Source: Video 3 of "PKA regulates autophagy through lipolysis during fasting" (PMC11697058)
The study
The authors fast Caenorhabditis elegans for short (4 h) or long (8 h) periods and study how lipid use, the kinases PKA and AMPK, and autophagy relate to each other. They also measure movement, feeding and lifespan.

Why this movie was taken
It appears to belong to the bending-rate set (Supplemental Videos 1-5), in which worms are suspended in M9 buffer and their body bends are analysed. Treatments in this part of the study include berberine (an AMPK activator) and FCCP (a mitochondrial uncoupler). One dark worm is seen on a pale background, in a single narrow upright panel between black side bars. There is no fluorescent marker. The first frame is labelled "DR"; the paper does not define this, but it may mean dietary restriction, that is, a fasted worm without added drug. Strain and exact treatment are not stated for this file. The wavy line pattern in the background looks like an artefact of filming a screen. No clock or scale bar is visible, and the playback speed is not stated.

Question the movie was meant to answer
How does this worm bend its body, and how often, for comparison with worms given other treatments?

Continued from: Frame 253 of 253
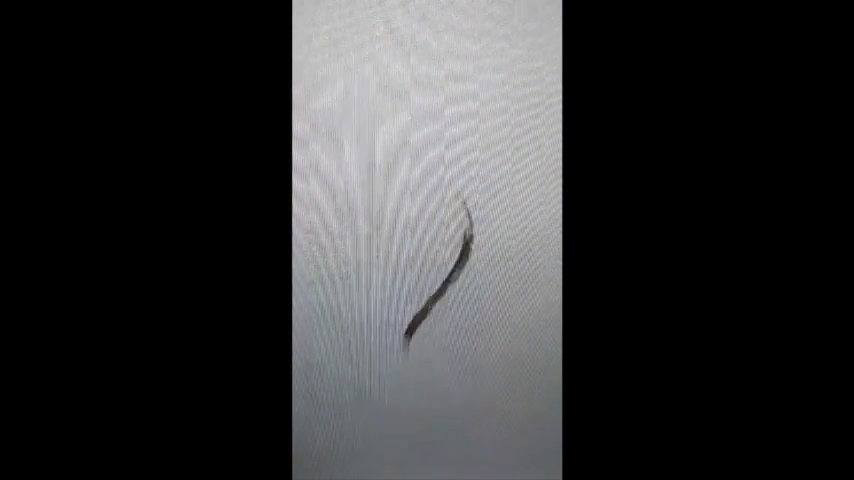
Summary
This single *C. elegans* swims in M9 by contracting dorsal and ventral body-wall muscle in turn. In other work, cholinergic motor neurons excite one side while GABAergic neurons inhibit the other, and this inhibition matters most for fast strokes (PMC7986531); stretch feedback helps carry each bend along the body. Here every bend that can be followed, from first frame to last, starts in the dark half and passes to the pale, tapered end, reaching it about a third of a cycle later. The dark end with its short clear tip is probably the head, and the worm probably swims forward throughout, without a reversal.

The worm thrashes with no sustained pause. The first cycle spans about 15 frames, probably stretched by held frames; later ones take 11–12, and the last two or three about 12–13. Bends stay deep on both sides and do not shrink with time. The body also drifts, sometimes against its own thrust, with later travel mainly toward the dark end. Muscle ATP supply therefore probably meets demand, but neither ATP nor stored fat is measured, and fasting is only inferred from "DR".

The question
The movie answers this partly. It clearly shows how the worm bends: alternating C-shapes linked by shallow S-shapes, with similar depth on both sides, deepest toward the dark end and shallower at the pale tip. Frames 37 and 105 show comparable Cs about six cycles apart; frame 253 shows an S late in a stroke.

It makes 21 full cycles in about 247 frames, a mean of 11.7 frames per cycle, or about 43 single bends in all. Playback speed is unknown, so this cannot become bends per second. The study's companion clips repeat frames at nearly the same intervals and can be compared if they play at the same speed. The Control worm takes about 11.4 frames per cycle, nearly the same as this one; the worm labelled "Hyper" about 20; and "Hyper" with atg-5 RNAi about 16. The FCCP worm bends slowly and irregularly, mostly in its front half. One worm per label shows no treatment effect by itself.

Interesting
1. Head and tail look ambiguous, but wave direction points one way. The dark end's thin clear tip resembles a tail, and the pale end's sharp gut edge (frame 105) resembles a pharynx border. Yet the pale region is about a quarter of the body, too long for an adult pharynx (about 130 of 900 µm, PMC4856095), while the dark end's tip is close to that share. In the Control worm too, waves start at the end with a short clear tip. Moderate confidence in a head at the dark end. Test: higher magnification or a pharyngeal marker.

2. This worm keeps the Control worm's rhythm while the "Hyper" worm strokes at little more than half that rate and the atg-5 RNAi worm is intermediate. If the labels mean mild and excessive energy-stress signalling, too much autophagy could be slowing muscle. Low confidence from single worms. Test: many worms per group at a fixed frame rate, with autophagy and muscle ATP sensors.

3. The last cycles are about one frame longer, while bends stay deep. Fatigue is unlikely so soon, since fed worms in other work tired only after about 60 minutes of swimming (PMC5385602), though a fasted worm could differ. Low confidence that the slowing is real. Test: film fed and fasted worms for minutes.

4. The gut region stays dark although the worm may be fasted. Fat stores, gut granules or retained food could remain; in other work, gut granules are lysosome-related. Moderate confidence that dark material is present, low on its identity. Test: Oil Red O staining and gut-granule imaging after 0, 4 and 8 h of fasting, alongside bending rate.

